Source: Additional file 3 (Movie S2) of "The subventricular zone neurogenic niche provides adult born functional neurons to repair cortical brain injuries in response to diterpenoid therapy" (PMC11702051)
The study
The authors test a diterpene, EOF2, given to mice with mechanical injuries of the motor cortex, and examine new neurons from the subventricular zone (SVZ) and the signalling protein neuregulin 1 (NRG1).

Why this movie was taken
It belongs to a time-lapse test of NRG1 release in culture. Neural progenitor cells from the SVZ of 7-day-old mice were transfected with membrane-bound human pro-NRG1 carrying mCherry in its N-terminal part and eGFP at its C-terminus. Loss of the mCherry part from the cell would lower the mCherry/eGFP ratio. From the text and file order this should be the control (diluent, no EOF2); the file itself has no treatment label. Colour is the mCherry/eGFP ratio in intensity-modulated display, on a scale running from red to blue; the legend does not spell out which end is high. Single panel; images every 2 min according to the methods. No clock or scale bar is visible in the frames supplied.

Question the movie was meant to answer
Does the mCherry/eGFP ratio of the cell change over time under this condition, and if so, how and where?

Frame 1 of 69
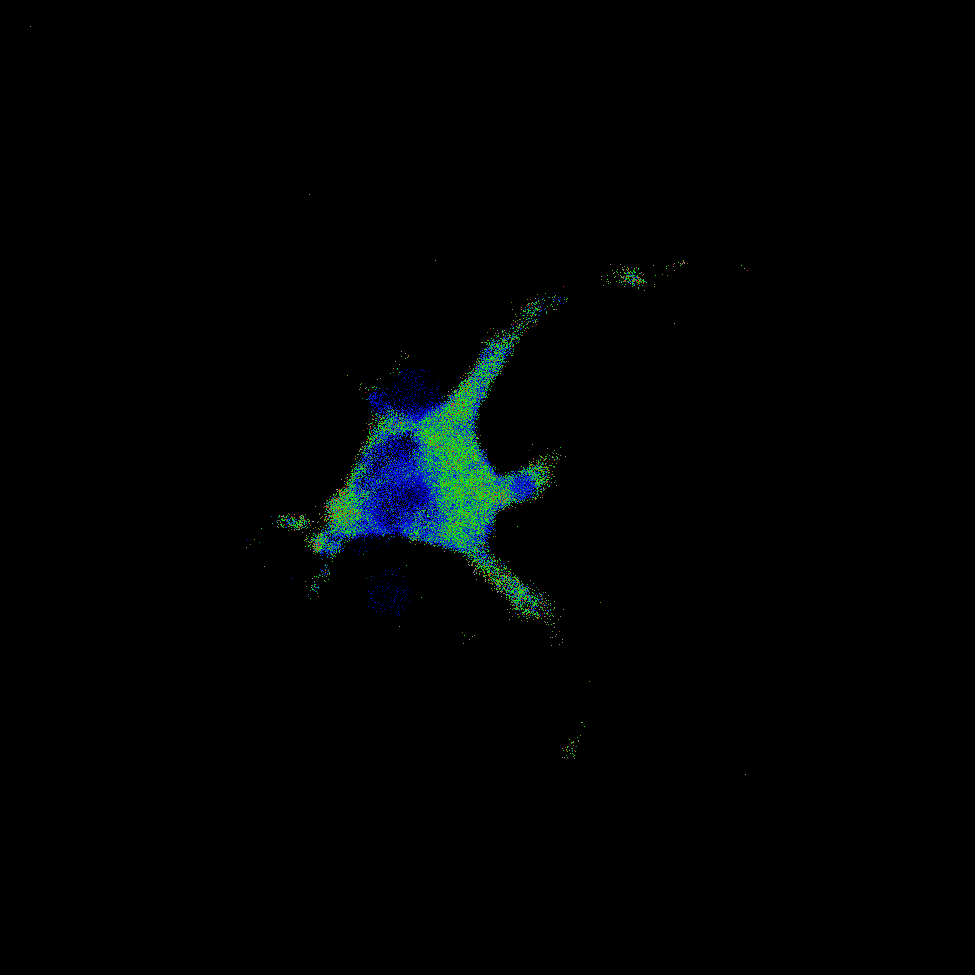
This neural progenitor cell carries a double-tagged membrane precursor, pro-NRG1, with mCherry on the N-terminal part that can be shed and eGFP on the C-terminal tail that stays behind. In other cells, metalloproteases such as ADAM17 cut the precursor beside the membrane, and the freed part can activate ErbB receptors on neighbours (PMC4929465). Shedding should therefore remove mCherry while leaving eGFP, lowering their ratio. If this is the diluent control, as the file order suggests, the movie will show how much the ratio drifts through basal shedding and turnover alone.

At the start, the cell is spread and multipolar, with several processes leaving a broad soma. The ratio is already uneven: the thick cytoplasm and the processes share an intermediate value, while a dim region on one side of the soma sits at about half of it on the display. The display runs in one unbroken series from empty background, through this value, to an opposite end, so the region probably has a low mCherry/eGFP ratio. It is probably the nucleus and its surroundings, where a membrane protein should be scarce; retained eGFP tail or weak signal could both lower the ratio there. A rounded spot in the short process shares that value, perhaps a vesicular compartment. One frame cannot show release.

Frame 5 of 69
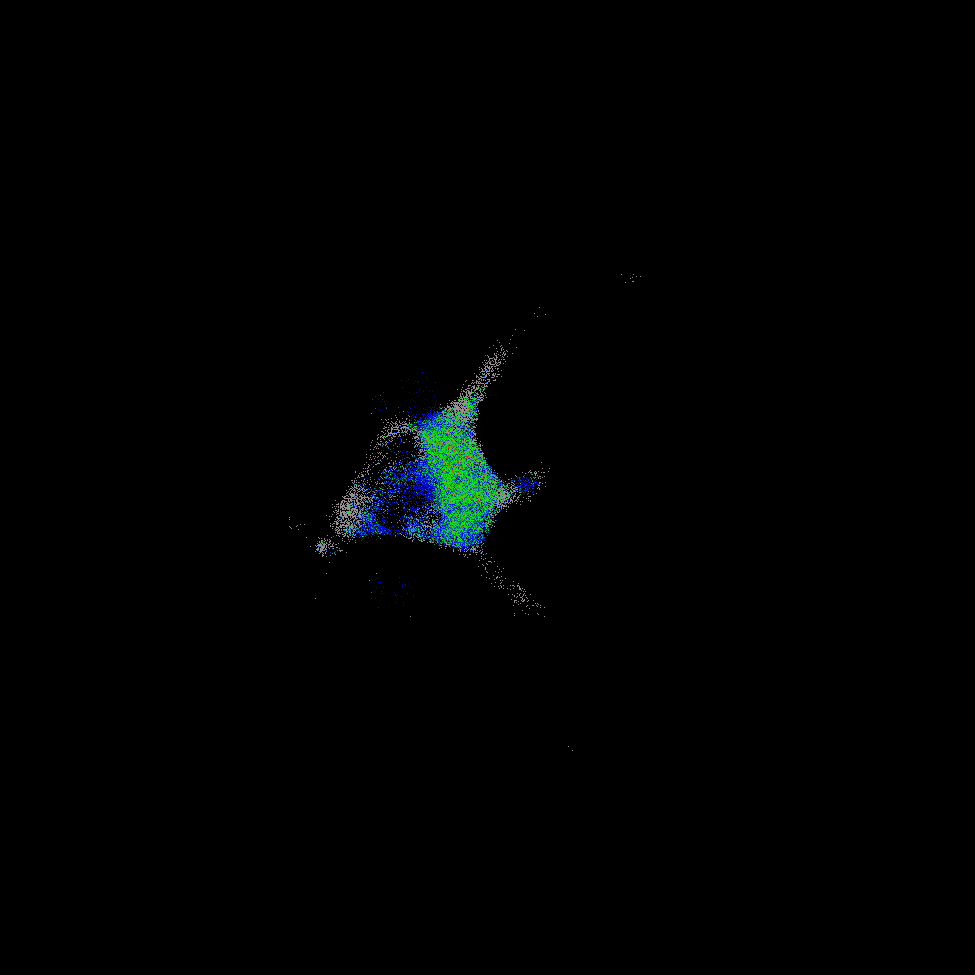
The cell shows no convincing loss of the mCherry part over these roughly 8 minutes. In the thick cytoplasm, where both tags are probably most abundant, the ratio stays near mid-scale, so any basal shedding is either too slow to see or balanced by newly delivered pro-NRG1.

The processes and the thin side of the soma do lose their mapped ratio, but this lapses partly, recovers within one frame, then lapses again. Shed mCherry could hardly be lost and replaced across the whole periphery that fast. More likely, these thin regions hold too little tagged protein for a reliable ratio, and small changes in signal or focus push them across the display limit. The sparser distal processes now fit weaker detected signal, perhaps from bleaching or focus, rather than retraction, because their bases and course hold.

The rounded spot in the short process keeps its place and distinct ratio throughout, as expected of a stable compartment rather than noise, though its identity remains a guess.

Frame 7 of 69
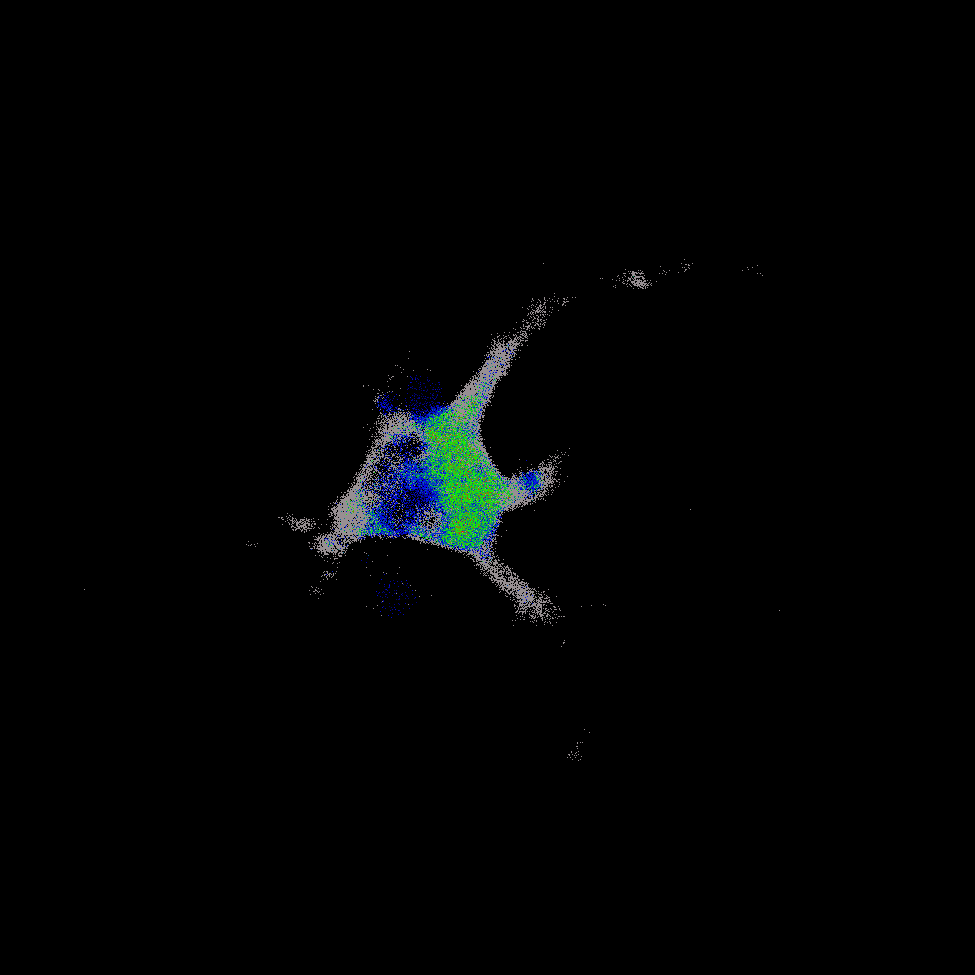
The cell still holds a steady mCherry/eGFP ratio where tagged pro-NRG1 is probably most abundant. The mid-scale area of thick cytoplasm narrows for one frame, then returns within about 2 minutes, too brief and reversible to read as shedding followed by resupply.

The processes fill in again along their earlier paths, with distal segments reappearing far from the soma. This confirms that they had not retracted, and the recovery argues against bleaching as the main cause of their fading; a focus or detection shift is likelier. Yet even with denser signal they mostly lack a mapped ratio, unlike at the start. Their points sit at one overflow value past the end opposite the nuclear side, with almost none approaching it, and they are commonest where signal is sparsest. That fits one channel, probably the eGFP denominator, falling to its detection floor in the thin processes. More cleaved protein there should instead shift the ratio gradually, and probably toward the nuclear-side value.

Faint round bodies just outside the soma share the extreme value of the spot in the short process, so that spot could be an adhering or out-of-focus object rather than a vesicular compartment.

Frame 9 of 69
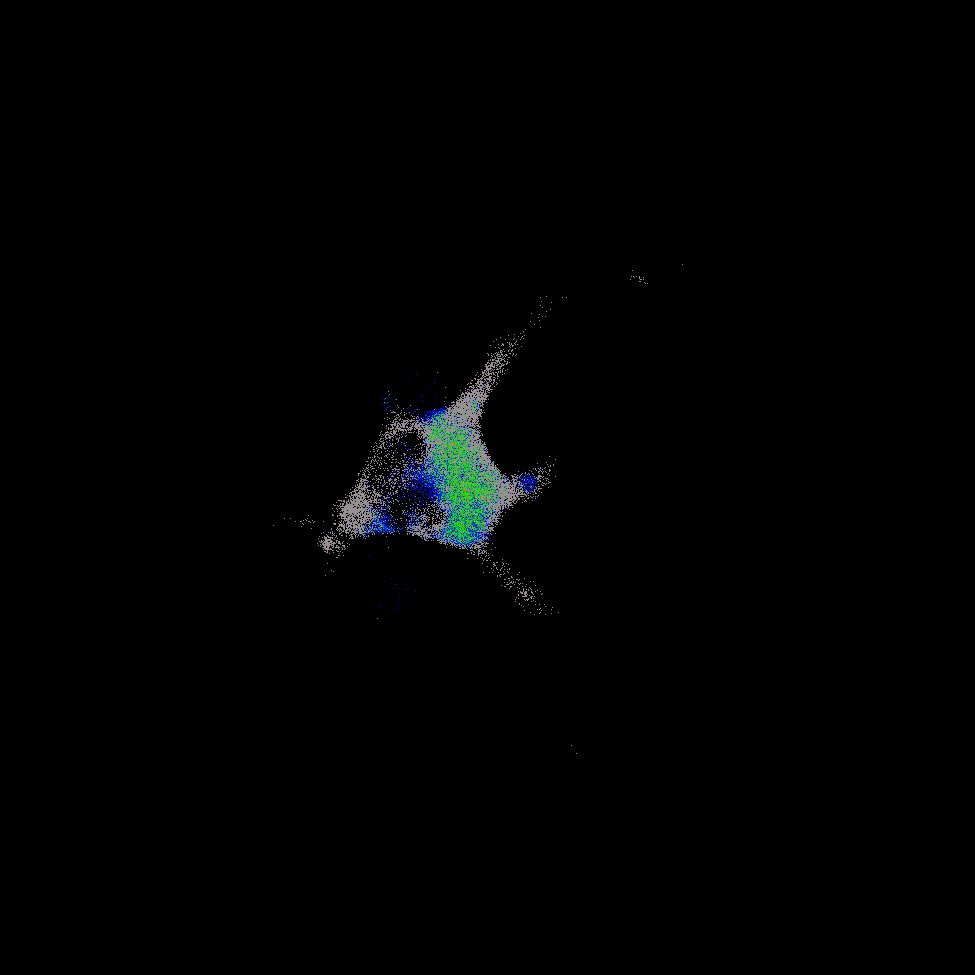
The cell gives no clear sign of NRG1 release over these roughly 4 minutes. Its thick cytoplasm, where pro-NRG1 probably accumulates, keeps a mid-scale core, but fewer pixels reach the high-numbered or low-numbered side consistently enough to call a shift, and the mapped area narrows from its margins. The narrowing goes further in each frame, yet similar narrowing reversed earlier, so it is not evidence of a lasting ratio change.

The processes thin out along unchanged paths, most at their far ends, and the nuclear side of the soma grows sparser. The round bodies outside the soma fade at the same time. Shedding from this cell should not dim separate objects together with it, so a shared change in focus or detection is the likelier cause, if those bodies are indeed separate. The soma holds its shape and the process bases stay put, which argues against retraction. Basal shedding too slow to see on this timescale remains possible.

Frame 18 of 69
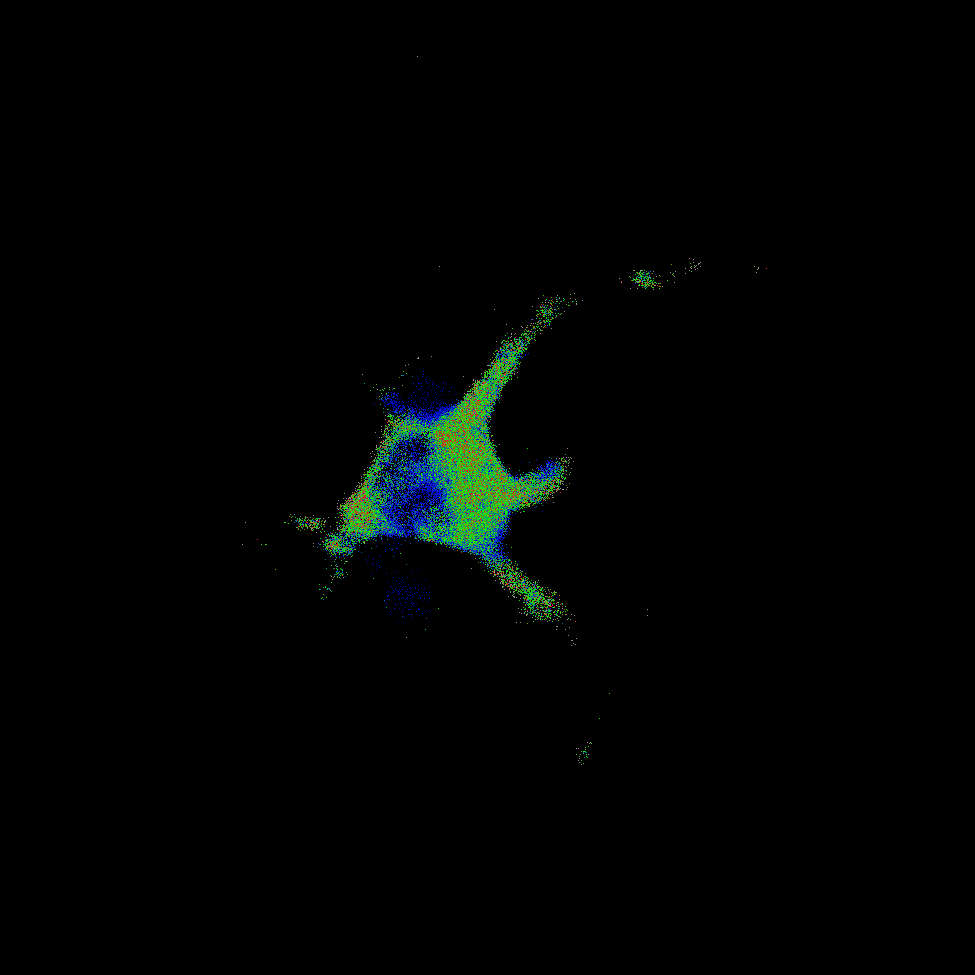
The cell shows no loss of the mCherry part over these roughly 18 minutes; its ratio probably moves the other way. The periphery first regains a mapped value near that of the thick cytoplasm. The upper process and thin soma margin largely recover within about 4 minutes, too fast for pro-NRG1 delivered from the soma, whereas the sparser lower process recovers only after about 10. That order fits a limit of detection.

The processes thin again and then fill out, reaching their old distal sites, so the cell keeps its arbor. The thick cytoplasm then steps by about a fifth toward the end of the scale opposite the nuclear side, and the opposite soma corner follows. Most of this shift persists through several frames with sparse signal, so noise or focus alone does not explain it. The nuclear region moves the same way. If that end means a higher ratio, as the display order suggests, the change is opposite to net shedding; new intact pro-NRG1, mCherry maturation or faster eGFP bleaching are candidates.

The spot in the short process now lies along its outer edge, farther from the soma, which favours a mobile compartment or adhering object over a fixed one.

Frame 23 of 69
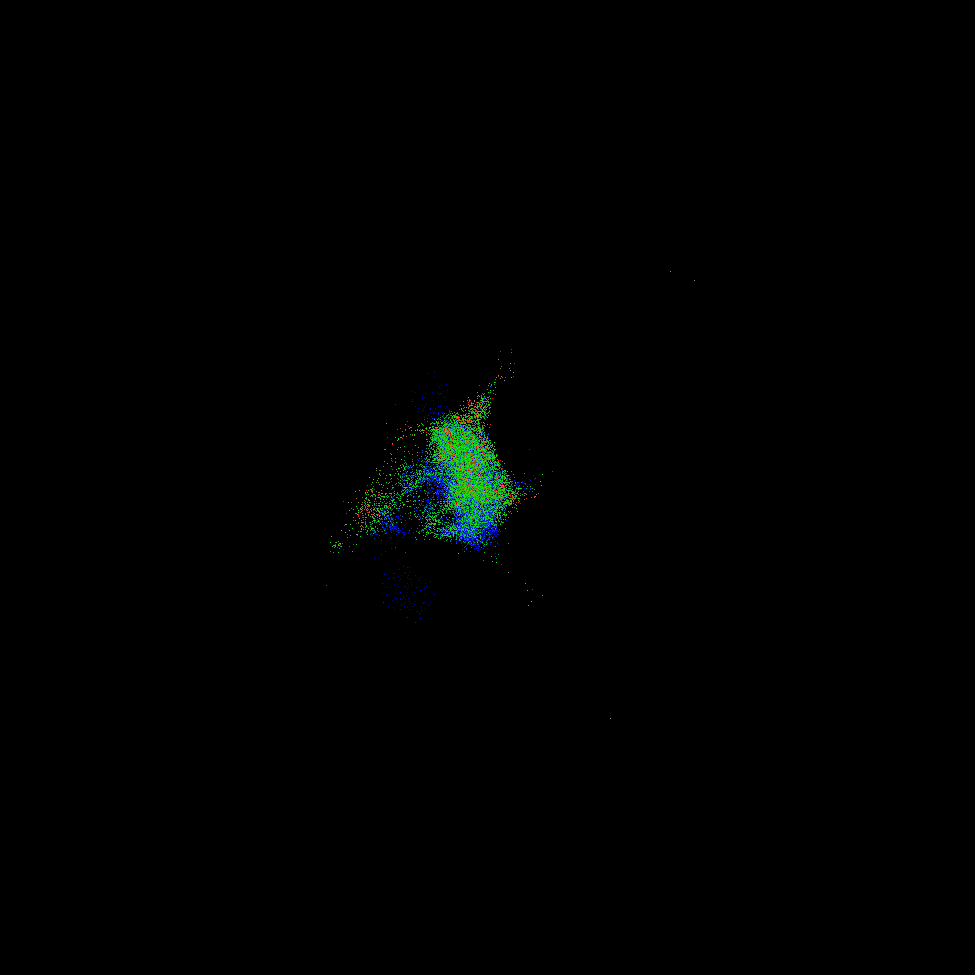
The cell keeps a steady mCherry/eGFP ratio for about 8 minutes, then abruptly loses most of its mapped signal within one 2-minute interval, which is unlikely to be NRG1 release. Shedding should leave the eGFP tail behind, yet the distal processes and thin soma margin nearly vanish together while the thick cytoplasm remains. A focal plane lifted above the flat periphery or a general drop in detection would explain this. The round body below the soma is almost unchanged, which favours focus, but the body above loses about three quarters of its points, so a drop in detection may contribute. Abrupt retraction or detachment cannot be excluded from this frame alone.

The remaining cytoplasm loses many points at the end of the scale opposite the nuclear side, and the lower soma shifts toward the nuclear-side value. A different optical slice or weak signal could cause this, so it is not yet evidence of cleavage.

Before the loss, the extreme-value spot in the short process lies closer to the soma again, supporting a mobile compartment or adhering object.

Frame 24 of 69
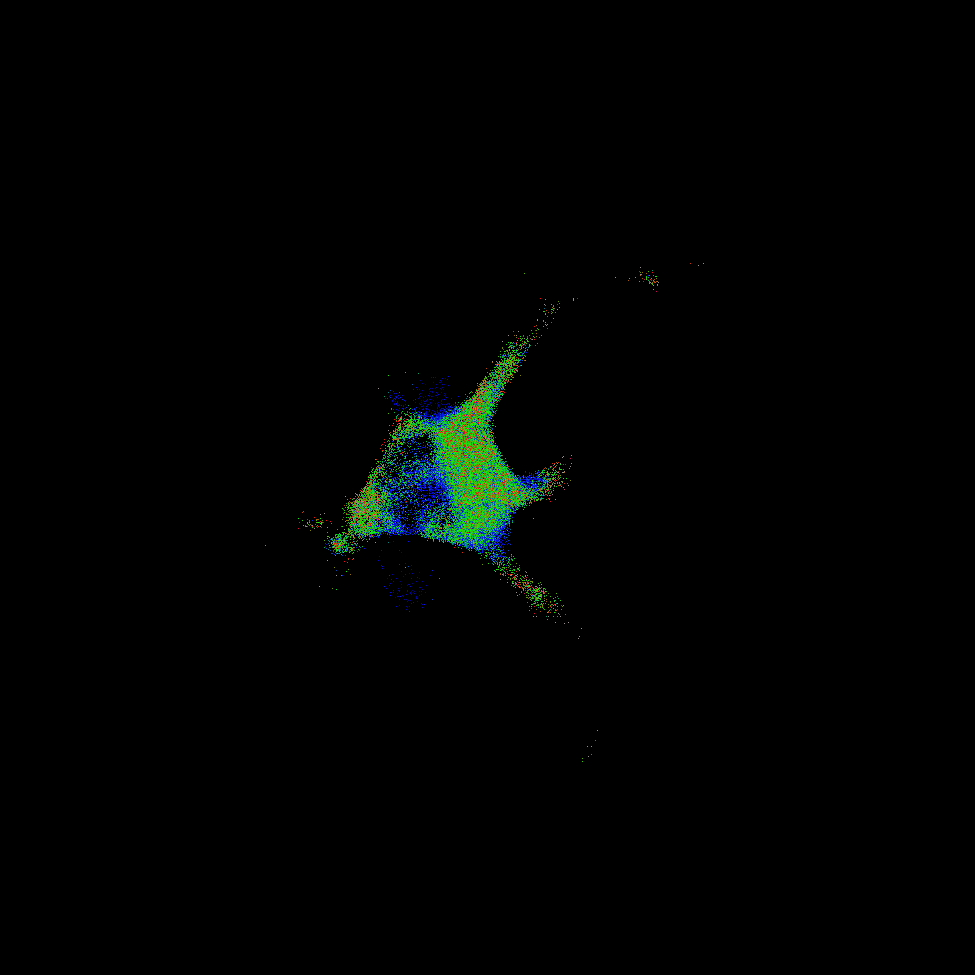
The cell is intact and still holds tagged pro-NRG1 throughout its arbor, so the sudden loss in the previous frame was not release. Within about 2 minutes the processes and thin soma margin reappear along their old paths, with distal patches far from the soma. Regrowth or resupply over such distances would take much longer, so retraction and detachment can now be set aside. The round body below the soma barely changed through the loss and the return, which fits a brief focus shift away from the flat periphery. The body above regains about three times as many points, however, so a dip in detection may have added to it.

The ratio recovers too: the thick cytoplasm and much of the lower soma are again mid-scale, with points at the end opposite the nuclear side. Their brief shift therefore needs no cleavage to explain it. The lower margin near the process base still has the nuclear-side value, perhaps because tagged protein is sparse there. Slow basal shedding remains untested by this reversal.

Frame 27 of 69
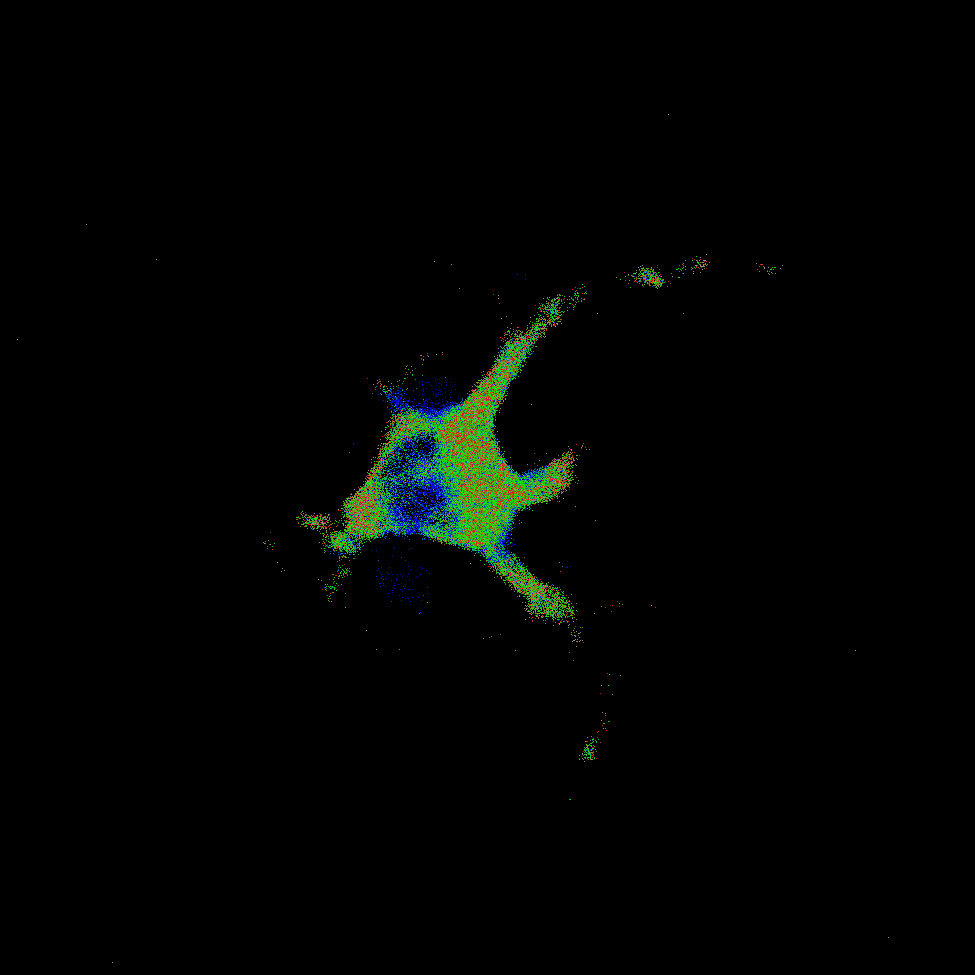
The cell keeps its arbor and its tagged pro-NRG1, with no release apparent over these 6 minutes. The processes and thin soma margin thin out over two frames, then all fill in together within about 2 minutes, exposing distal segments along both long processes. Simultaneous growth or resupply over such distances is implausible. The round bodies above and below the soma also regain about twice as many points, so a general rise in detection explains this filling at least as well as a return of focus.

As the signal fills in, the thick cytoplasm and the opposite soma corner gain many points at the end of the scale away from the nuclear side. Part of this accompanies dense signal, but the thick cytoplasm also lies about a tenth farther along the scale than in similarly dense frames some 16 minutes earlier. A slow drift of the ratio therefore seems to underlie the fluctuations, and by the likely order of the scale it is a rise, not the fall expected from net shedding.

The spot in the short process is now largely masked by mid-scale signal, as if it lay at another height. Its earlier shifts in position may therefore have been focus effects, which weakens the mobile-compartment reading.

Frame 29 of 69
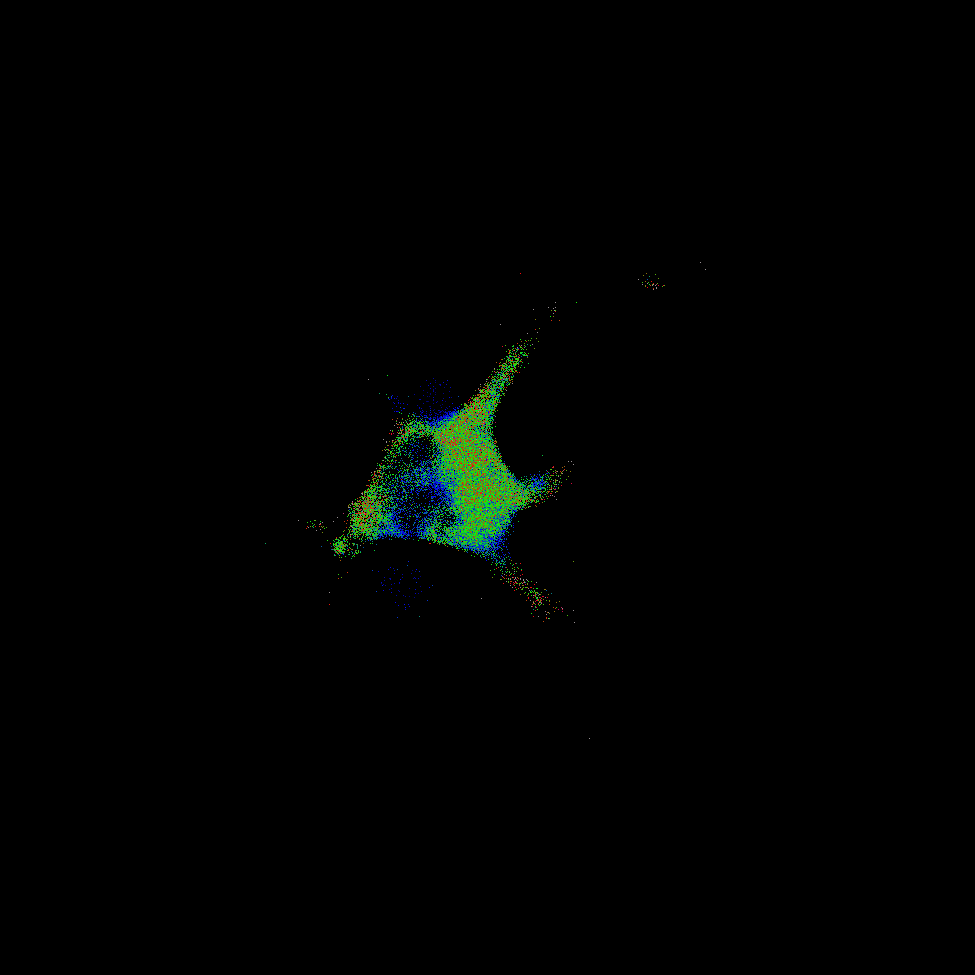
The cell again shows no sign of releasing NRG1. For about 2 minutes its arbor and ratio hold nearly steady, then in the next 2 minutes all its processes and the thin soma margin thin out together, and most distal segments drop out. Cleavage should leave the eGFP tail in place, and the surviving stretches still follow their old paths, so a focus shift away from the flat periphery remains likelier than release or retraction. The round body below the soma becomes slightly clearer as the processes fade, which also argues against a general drop in detection.

The thick cytoplasm keeps its mid-scale core, but its lower margin moves toward the nuclear-side value, much as it did in the earlier brief loss that reversed. This is not yet a lasting fall or rise in ratio.

The spot in the short process stands out again near the soma as the surrounding signal thins, supporting a structure at a different height rather than one that travels.

